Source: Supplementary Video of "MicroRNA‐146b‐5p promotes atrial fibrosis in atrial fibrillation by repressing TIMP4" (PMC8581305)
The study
The authors ask whether a microRNA, miR-146b-5p, plays a part in atrial fibrosis in atrial fibrillation. They use a dog model, a mouse heart-attack model, and a culture model in which atrial-like cardiomyocytes made from human induced pluripotent stem cells are grown in direct contact with fibroblasts.

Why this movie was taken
It is part of the basic description of the culture model, in which both cell types share one dish as a monolayer. The view is a single transmitted-light panel with no fluorescent marker; colour carries no information. The bright disc on black looks like a microscope field filmed through an eyepiece, and the disc edge shifts between the first and last frames, so whole-field movement may come from the camera. No labels mark which cells are which. The movie has no descriptive caption; whether the cells were electrically paced or transfected, the fibroblast species, the magnification, scale and frame interval are not given in the text available.

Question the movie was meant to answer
Can the two cell types be told apart in the living co-culture by how they look or behave?

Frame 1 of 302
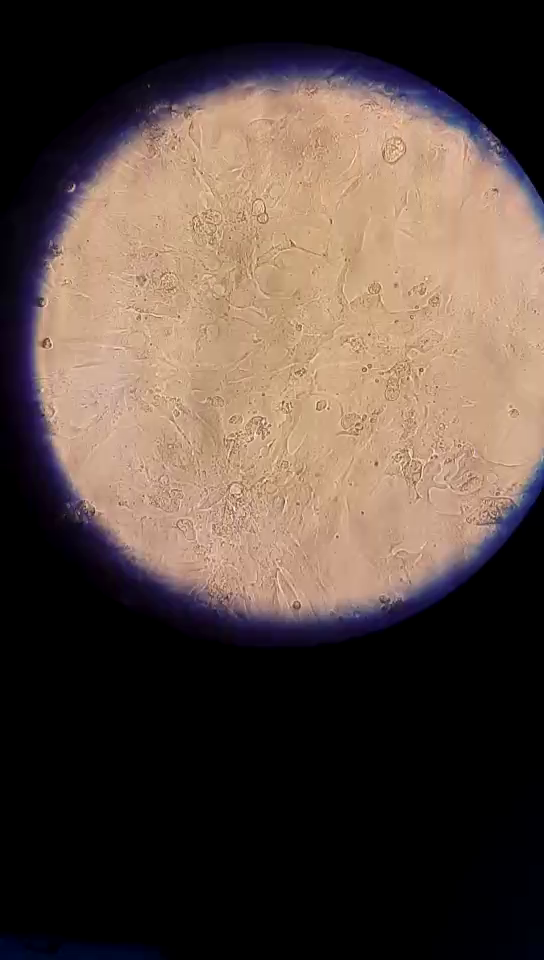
The co-culture joins two partners in one sheet: human iPSC-derived atrial-like cardiomyocytes, which contract, and fibroblasts, which secrete and remodel matrix. In cardiomyocytes generally, each action potential admits calcium, triggers more release from the sarcoplasmic reticulum, and shortens the sarcomeres; gap junctions pass excitation to neighbours, and many iPSC-derived cells fire without pacing. Fibroblasts lack that machinery, but can be tugged by a beating neighbour or weakly coupled to it electrically. In the fibrillating atrium, signals between these partners can drive fibrosis, and direct contact lets the authors ask whether miR-146b-5p takes part. The test here is simpler: does behaviour separate the cell types?

The cells are attached and widely spread, forming a thin, uneven layer. Long, slender cells and processes, some in roughly parallel bundles, fit fibroblasts, while thicker, granular clusters among them are probable cardiomyocyte groups. Neither identity is secure, because spread cardiomyocytes can be thin too, and sarcomeres are not resolved. Rounded, refractile bodies and vacuole-like profiles may be loosely attached or dying cells, common in such cultures. A still frame cannot show contraction, so the useful evidence will be rhythmic, local shortening that returns to rest, distinct from the whole field shifting with the camera.

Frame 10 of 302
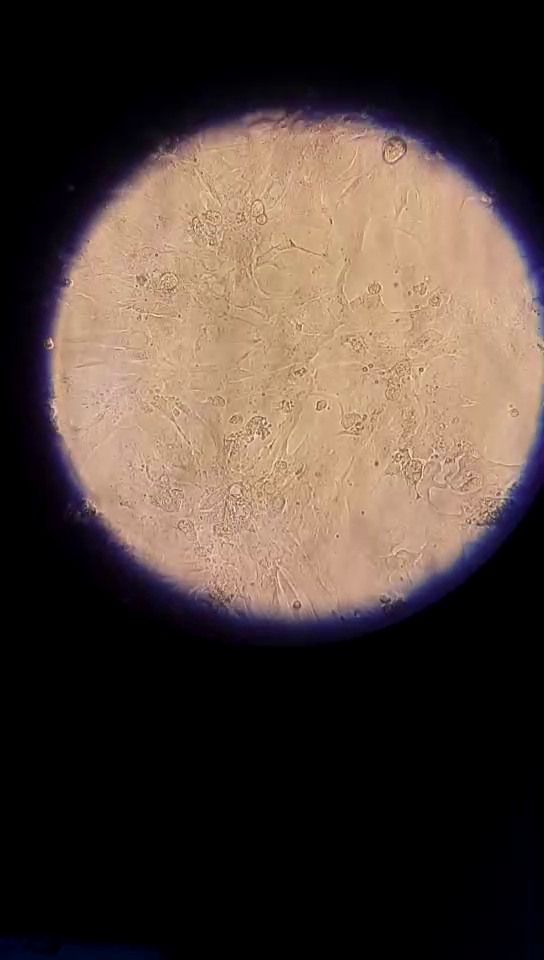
The co-culture begins a beat at the end of this interval. After eight frames at rest, the sheet pulls inward at several places at once from about frame 9, and by frame 10 most of the shortening is done. The lobed granular cluster and the paired rounded cells beside it shift toward the finely streaked tissue between them, while slender processes draw in toward a granular clump elsewhere in the sheet. Movement in different directions at different places cannot come from the camera, and the illuminated edge, which sweeps inward over the same frames, is a separate optical change.

So abrupt a pull fits cardiomyocytes, in which an action potential generally releases calcium and shortens the sarcomeres; fibroblasts pull far more slowly. The movie reports the shortening, not the voltage or calcium behind it. The tissue moves toward flat, streaked areas as well as with the rounded clusters, so the granular groups that I took for probable cardiomyocytes may partly be passengers on contracting cells around them.

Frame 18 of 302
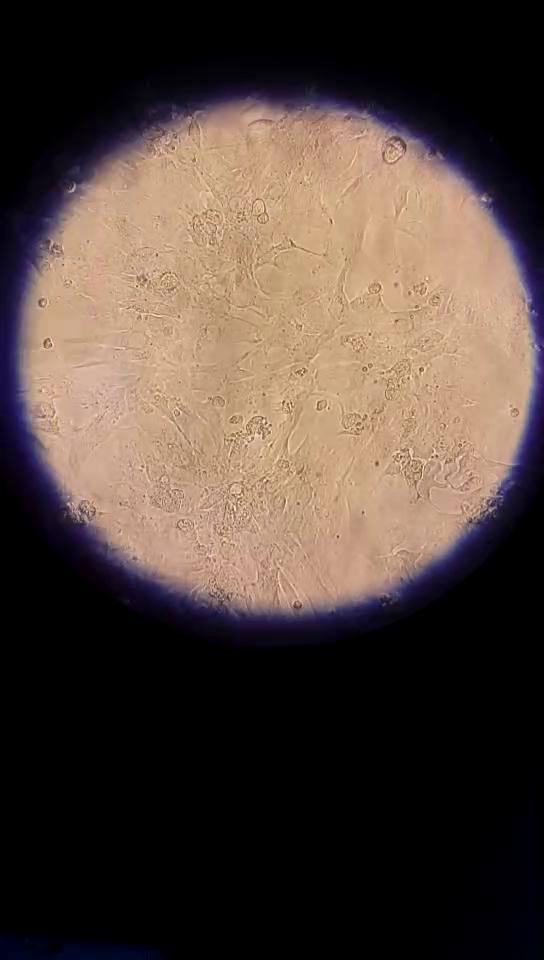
The cardiomyocytes complete their beat and relax. Shortening peaks near frame 12 and the displaced cells are back in place by about frame 18. The contraction stays above half its height for between six and seven frames, about 0.2 seconds if this is ordinary video rate, which is a guess. Relaxation generally follows as calcium is pumped back into the sarcoplasmic reticulum, while stretched cells and adhesions spring back.

The lobed granular cluster is deformed as well as moved: its far side travels about a twentieth of the cluster's length, roughly twice as far as the side nearer the streaked tissue, so the cluster is shortened by a few percent. The paired rounded cells move almost as one unit, as carried cells would. Recoil to the starting position, with neighbours moving in opposing directions, is cardiomyocyte behaviour, but being moved does not show that a given cell contracts. The lit edge meanwhile moves back outward over the layer, independently of the beat.

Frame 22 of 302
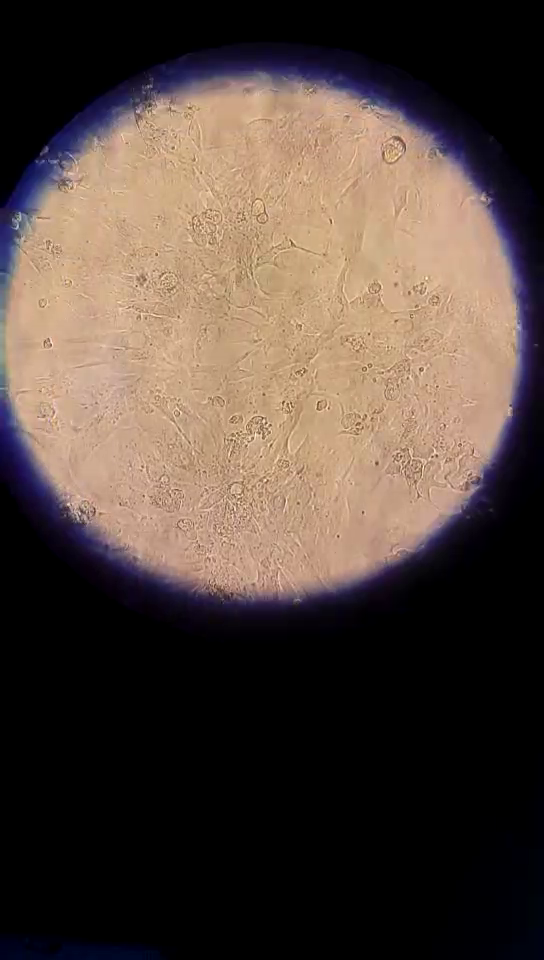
The co-culture rests between beats. The lobed granular cluster, now back at its relaxed length, keeps its lobes the same distance apart, and the thin processes running past it are neither pulled in nor released. In cardiomyocytes generally, this is the phase when cytosolic calcium is low and the membrane drifts or waits toward the next action potential. Stillness here cannot by itself separate the two cell types, because resting cardiomyocytes and fibroblasts both hold their shape.

Small rounded bodies near the rim turn paler without moving or changing size. They fade as the lit edge shifts away from them, so this is a change in lighting contrast rather than swelling, lysis or detachment. Their dark, refractile look near the rim is therefore poor evidence for the dying cells I suggested at the start; rounding alone suggests weak attachment.

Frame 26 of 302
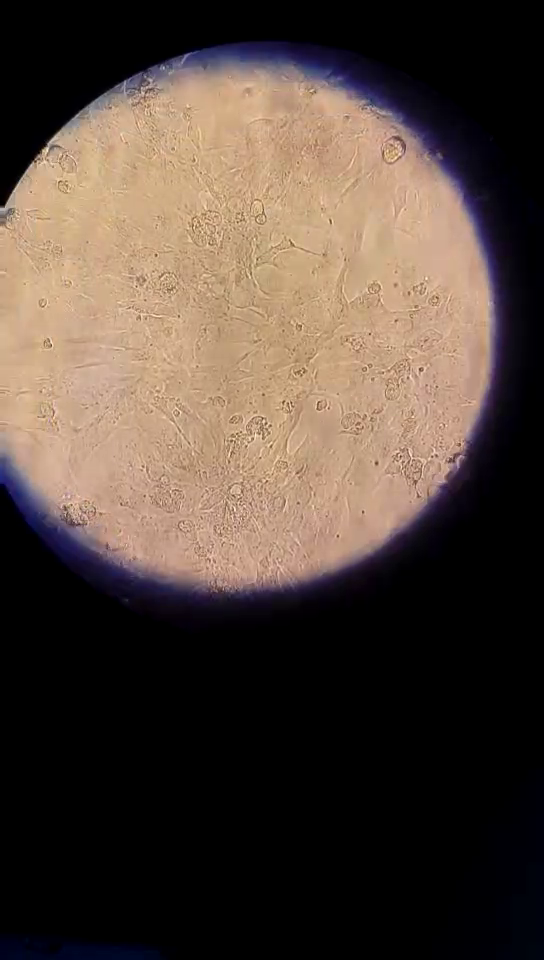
The cardiomyocytes start a second beat at the end of this interval, about 17 frames after the first. The lobed granular cluster and the paired rounded cells begin the same shift toward the streaked tissue between them by frame 26. A repeat in the same places and directions points to rhythmic excitation shared by several groups. At ordinary video rate, still a guess, the spacing would be about 0.56 seconds, or a little over 100 beats per minute. Spontaneous firing and electrical pacing would look the same.

The branched granular cluster near the rim hardly moves, and keeps its thin connections at the same length. It is therefore not contracting strongly and is not firmly tied to the beating tissue. It could hold fibroblasts, stressed cells or poorly coupled cardiomyocytes. The cells beside it turn darker and more sharply outlined as the lit edge closes in, without shifting relative to their neighbours, so that contrast change is oblique lighting rather than rounding up or contraction.

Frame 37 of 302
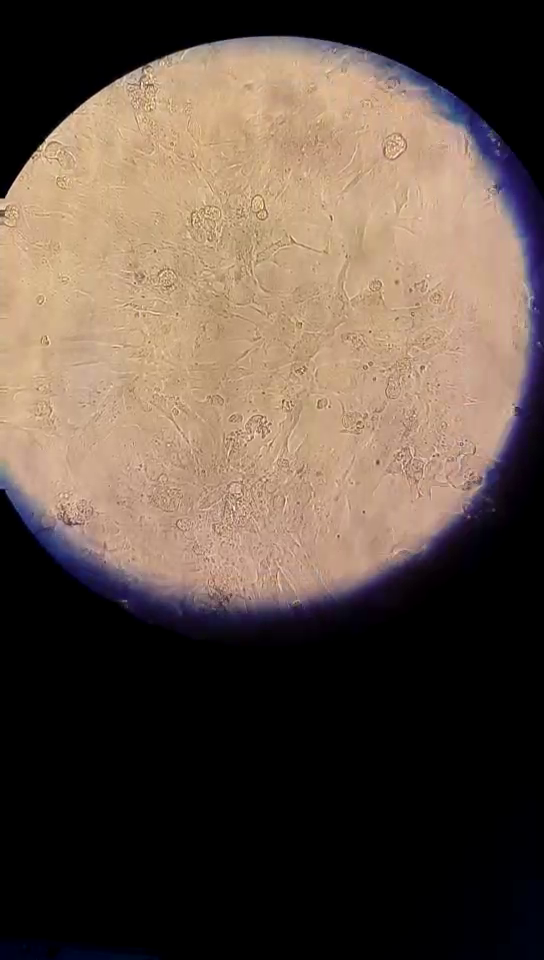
The cardiomyocytes complete the second beat, shortening to a peak near frame 29 and relaxing by about frame 34. The branched, angular cell in the sparse region is drawn slightly toward the lobed cluster and its partners, so that the gap to the paired rounded cells narrows by about two percent and reopens. Its drawn-out processes thus carry force from beating tissue. That fits a fibroblast being tugged by its neighbours, although a thin cardiomyocyte shortening weakly could look similar.

As the sheet relaxes, a slower spreading apart of features begins. It is graded across the whole field and does not recoil with the beat, as a camera or focus change would produce, so it is separate from the contraction.

The lit edge recedes and shows that the branched granular cluster near the rim continues into further outlined cells, so it is probably part of a larger connected group. That group stays almost still through the beat.

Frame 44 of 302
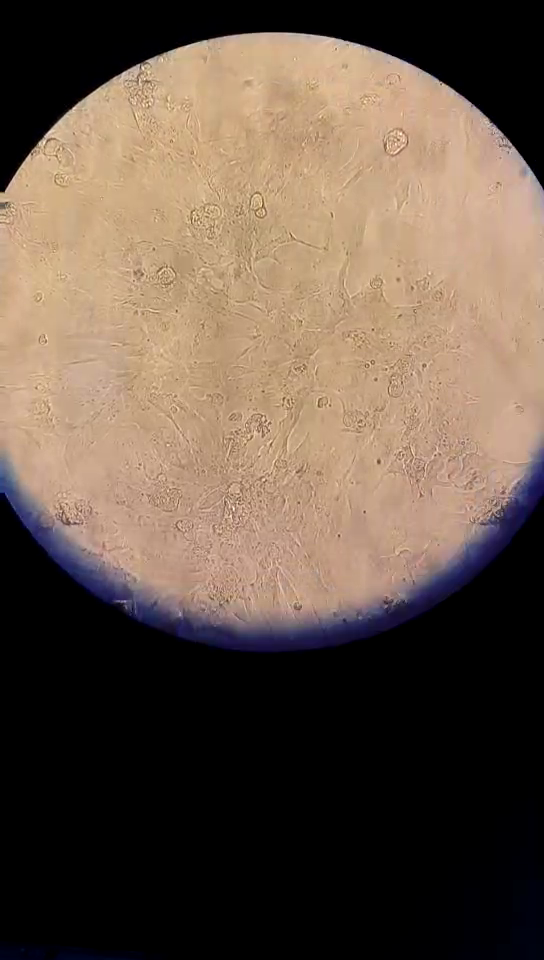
The cardiomyocytes fire a third beat, again about 17 frames after the last. The pull begins near frame 42 and the tissue is close to full shortening at frame 44, with the lobed cluster and paired rounded cells drawn toward the streaked tissue as before. The whole field is still being magnified over these frames, so the beat appears as local inward movement on top of a uniform spread.

The branched granular cluster near the rim again keeps its arms and its distance from the small bodies around it. As the lit edge retreats, another granular clump appears beyond the pale, outlined cells beside it, which supports a wider aggregate. Because this aggregate stays almost still while other parts of the sheet shorten, its cells are probably not strongly contracting cardiomyocytes, though weak or uncoupled ones remain possible. Its softer outlines follow the lighting, so they do not indicate flattening or relaxation.

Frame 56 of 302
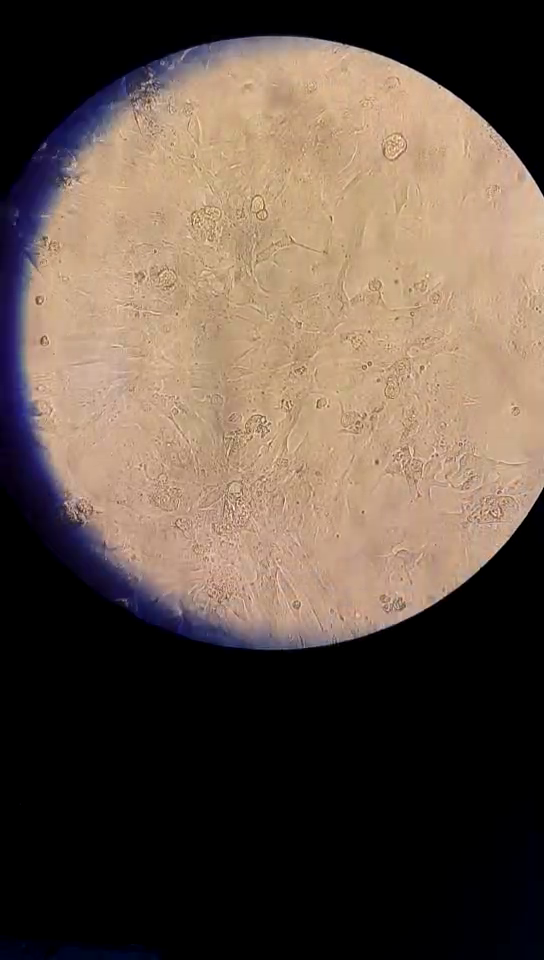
The cardiomyocytes finish the third beat, peaking near frame 46 and relaxing by about frame 52, then rest until frame 56. The lobed granular cluster and the paired rounded cells return to their places, and the branched cell's process is released with them. The field shrinks back slowly over the same frames, evenly in all directions, so that change is again optical. Small rounded bodies darken where the lit edge closes in but keep their size, so nothing suggests that they are dying or detaching.

The granular clump beyond the branched cluster, now fully lit, has a grainy centre inside a broader, paler outline, more like a spread, attached cell or small group than a compact aggregate. The grains could be organelles crowded around a nucleus, which either cell type can show. Its neighbourhood takes little part in the beat, which weighs against strongly contracting cardiomyocytes there without proving fibroblasts.

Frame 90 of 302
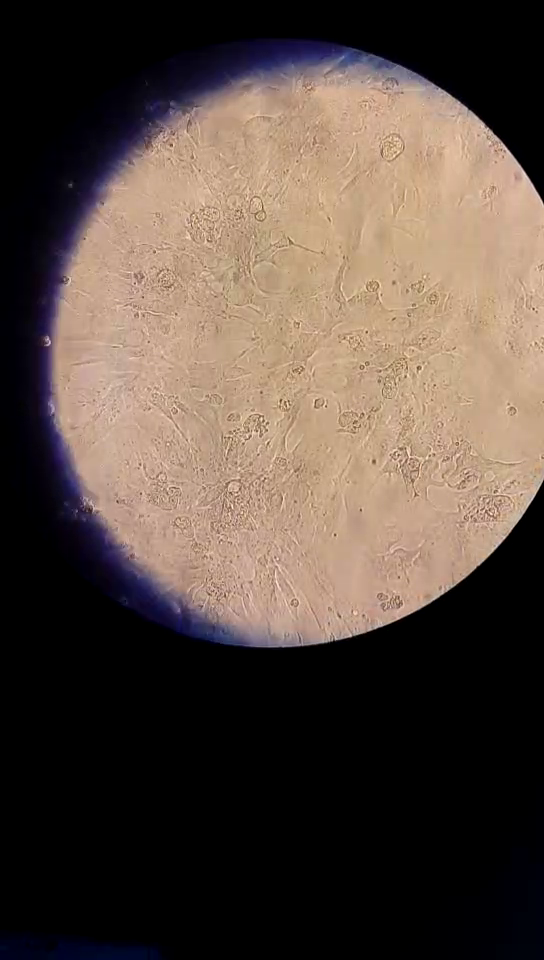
The cardiomyocytes beat twice here, starting near frames 59 and 76, and are relaxed again by frame 90. The five beats so far are almost evenly spaced, at about 17 frames. At ordinary video rate, still a guess, that is roughly 108 beats per minute, with each contraction lasting about 0.2 seconds at half height. Atrial-like engineered human heart muscle paced at 3 Hz took about 0.08 seconds to peak and 0.12 to relax (PMC6294072), so this guess gives a plausible twitch.

The separate contracting sites start within about one frame of each other, so excitation probably reaches them by electrical coupling rather than each keeping its own time. In other iPSC-cardiomyocyte sheets, contraction likewise began at multiple sites during a spontaneous beat (PMC7511828). Two small rounded cells near the rim change from dark to bright with the moving lit edge, without a matching change in shape, which fits thick, rounded cells bending light like lenses.

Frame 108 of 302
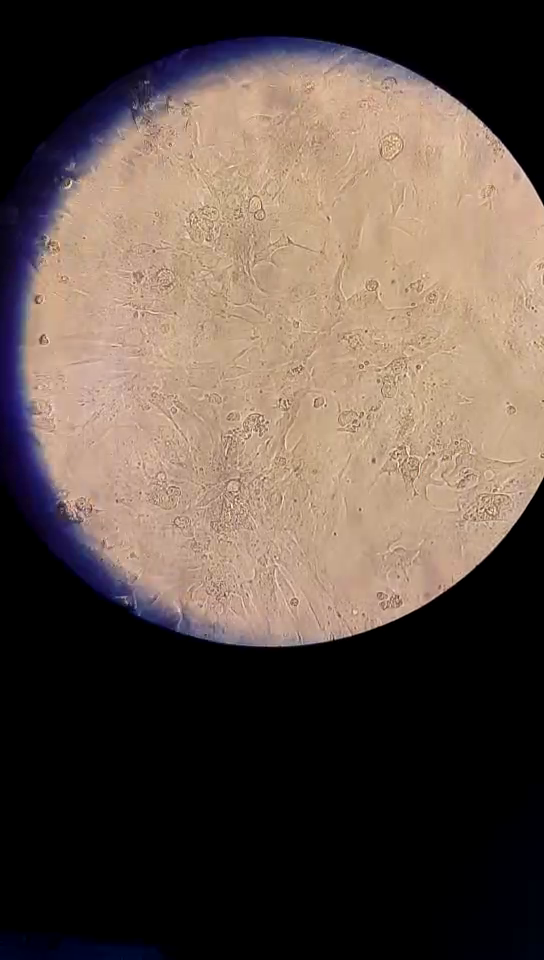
The cardiomyocytes beat once, starting near frame 93 and relaxing by about frame 104, so the regular rhythm continues. Not all cells move together. The round granular cell near the lobed cluster barely shifts during the fast shortening and makes its main small movement about five frames after it starts, as its neighbours relax. It may be loosely attached and dragged along late, lie between two groups that let go at different times, or touch a patch activated after a delay. Timing of movement alone cannot choose between these.

As the lit edge moves outward, it uncovers more small rounded cells and granular material at the margin. The rounded cells turn from bright to dark, again lens-like refraction rather than a change in the cells. Rounded cells are therefore scattered across the culture, but roundness identifies neither cell type, since either can round up when weakly attached or stressed.

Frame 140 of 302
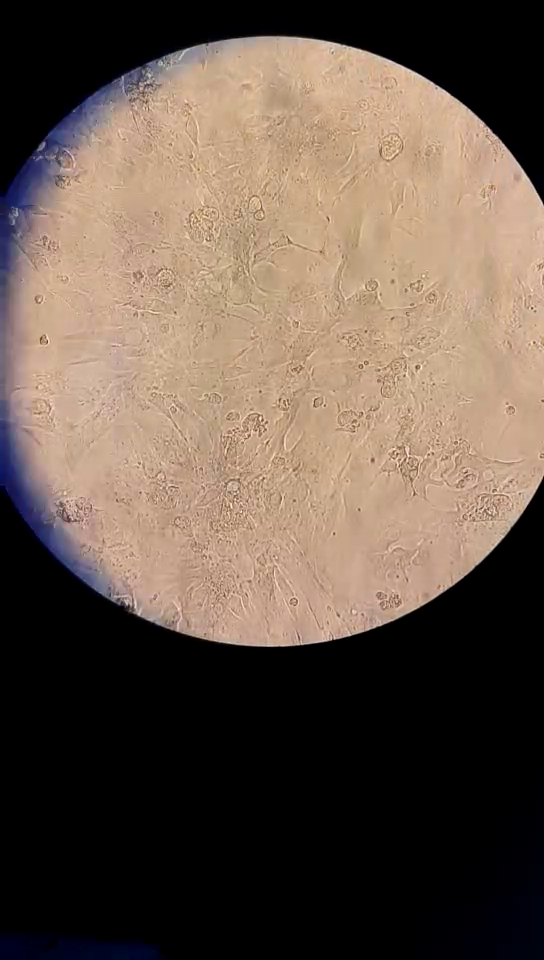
The cardiomyocytes beat twice more, starting near frames 110 and 127, and are at rest at frame 140. The spacing remains about 17 frames and the movement keeps the same pattern, so one stable rhythm governs the sheet. The lobed granular cluster and the paired rounded cells are pulled toward the streaked tissue, the branched cell's process follows with a much smaller shift, and open areas of the sheet hardly move. This grading is what a mixed layer should show, with contracting cells deforming non-contracting ones attached to them. In other co-cultures, coupled fibroblasts can also load cardiomyocytes electrically and slow conduction (PMC7113375), but nothing here measures that.

The lit edge moves outward and partly back, showing that the bright speck near the rim belongs to a rounded cell with a grainy interior, beside a larger oval one. Slender processes run close to them, so the attached layer continues there. These processes fit fibroblasts, but form alone cannot identify them.

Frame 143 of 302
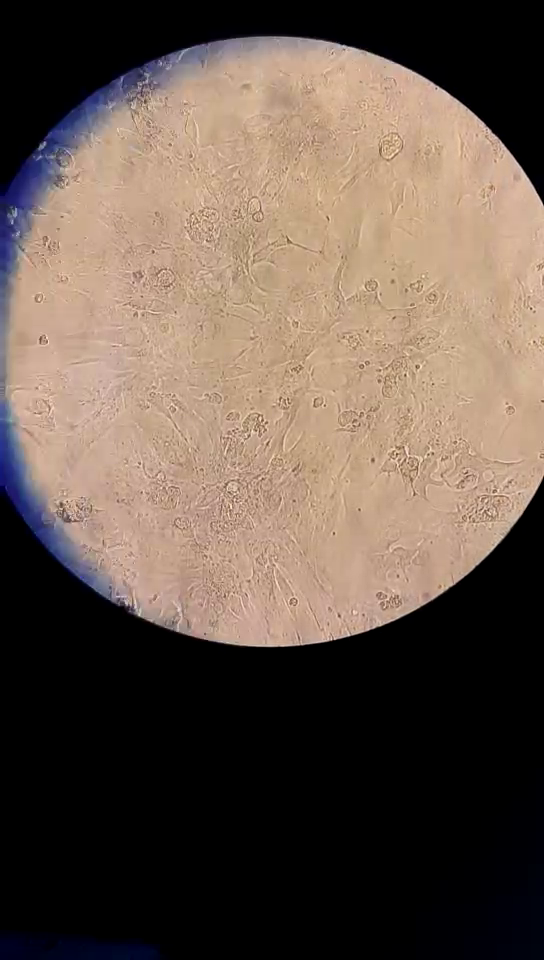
The cardiomyocytes fire early. The next beat begins near frame 141, only 13 to 14 frames after the last instead of 17, and reaches its peak at frame 143. The lobed granular cluster and the paired rounded cells are drawn toward the streaked tissue in the same directions as before, so excitation probably spreads through the same coupled cells. Spontaneous pacemaking in such cultures can vary from beat to beat, and a premature impulse from another site is also possible. An uneven camera frame rate could mimic an early beat, so the cause stays open.

The lit edge jumps inward and returns almost to where it was, while the rounded cells near the rim darken or brighten and recover. This shading follows the edge rather than the sheet's shortening, and again fits refraction in thick cells, not swelling or death.

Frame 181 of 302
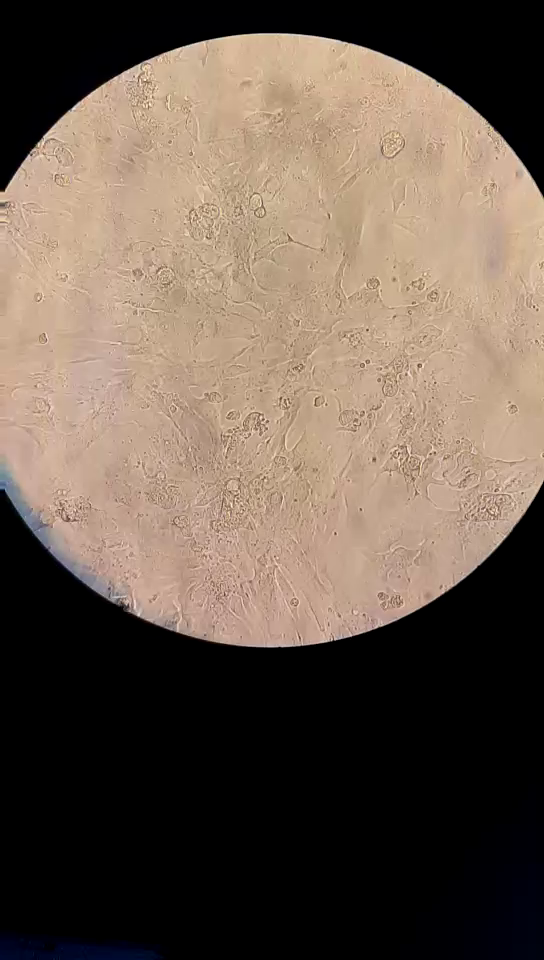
The cardiomyocytes relax from the early beat by about frame 150, then beat twice more, starting near frames 156 and 172, and are at rest again by frame 181. The intervals, about 15 to 16 frames, are shorter than the 17 seen before, so the rhythm has sped up slightly. Each contraction still lasts between six and seven frames at half height. If the camera had merely dropped frames steadily, the contractions should have looked shorter too, so a real change in firing is more likely, though not proved.

The field is magnified by two to three percent and then shrinks back, evenly in all directions, which is a camera or focus change on which the local pulls are superimposed. With the shadow gone from most of the margin, the large oval cell shows a smooth outline and its rounded neighbour a grainy interior. Both look intact, but neither feature identifies a cell type. The soft dark patches near the cluster cross cell borders, so they probably reflect uneven lighting or compression.

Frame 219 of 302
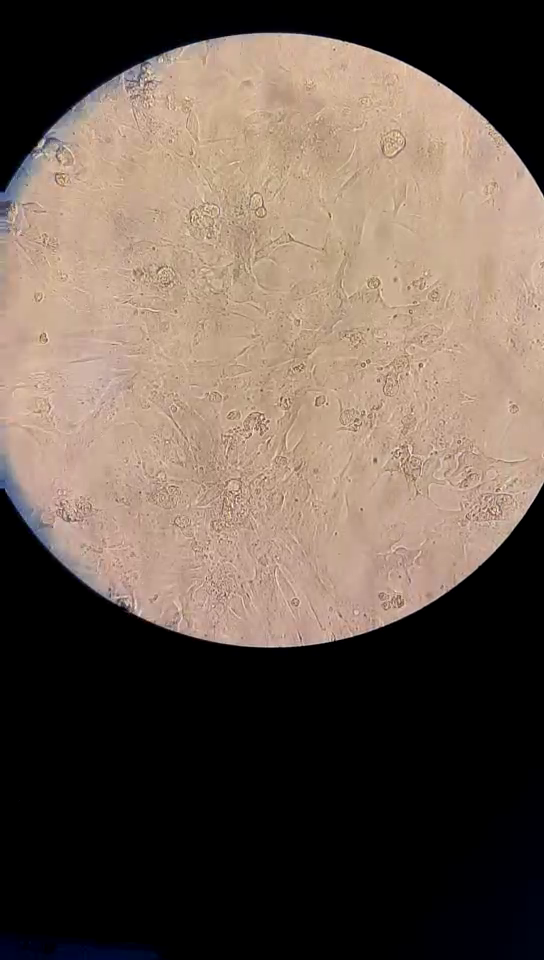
The cardiomyocytes beat twice, unevenly: one beat starts near frame 185, only 13 frames after the last, and the next near frame 206, after a pause of 21. A premature impulse that resets the pacemaker would give such a short-then-long pair, but ordinary variability could too. The beat after the pause is not clearly stronger.

The most telling site is the granular clump on which slender processes converge. With each beat the processes and surrounding tissue are drawn toward it from opposite sides and released, while the clump and the arched granular cluster beside it move little. The clump therefore marks a centre of shortening. Cardiomyocytes there, or in the flat tissue round it, are pulling, and the slender cells are either contracting with them or being tugged. Being slender does not by itself make a cell a fibroblast here.

The granular clump near the rim becomes harshly contrasted as the shadow closes over it and regains its paler look afterwards, which is lighting rather than injury.

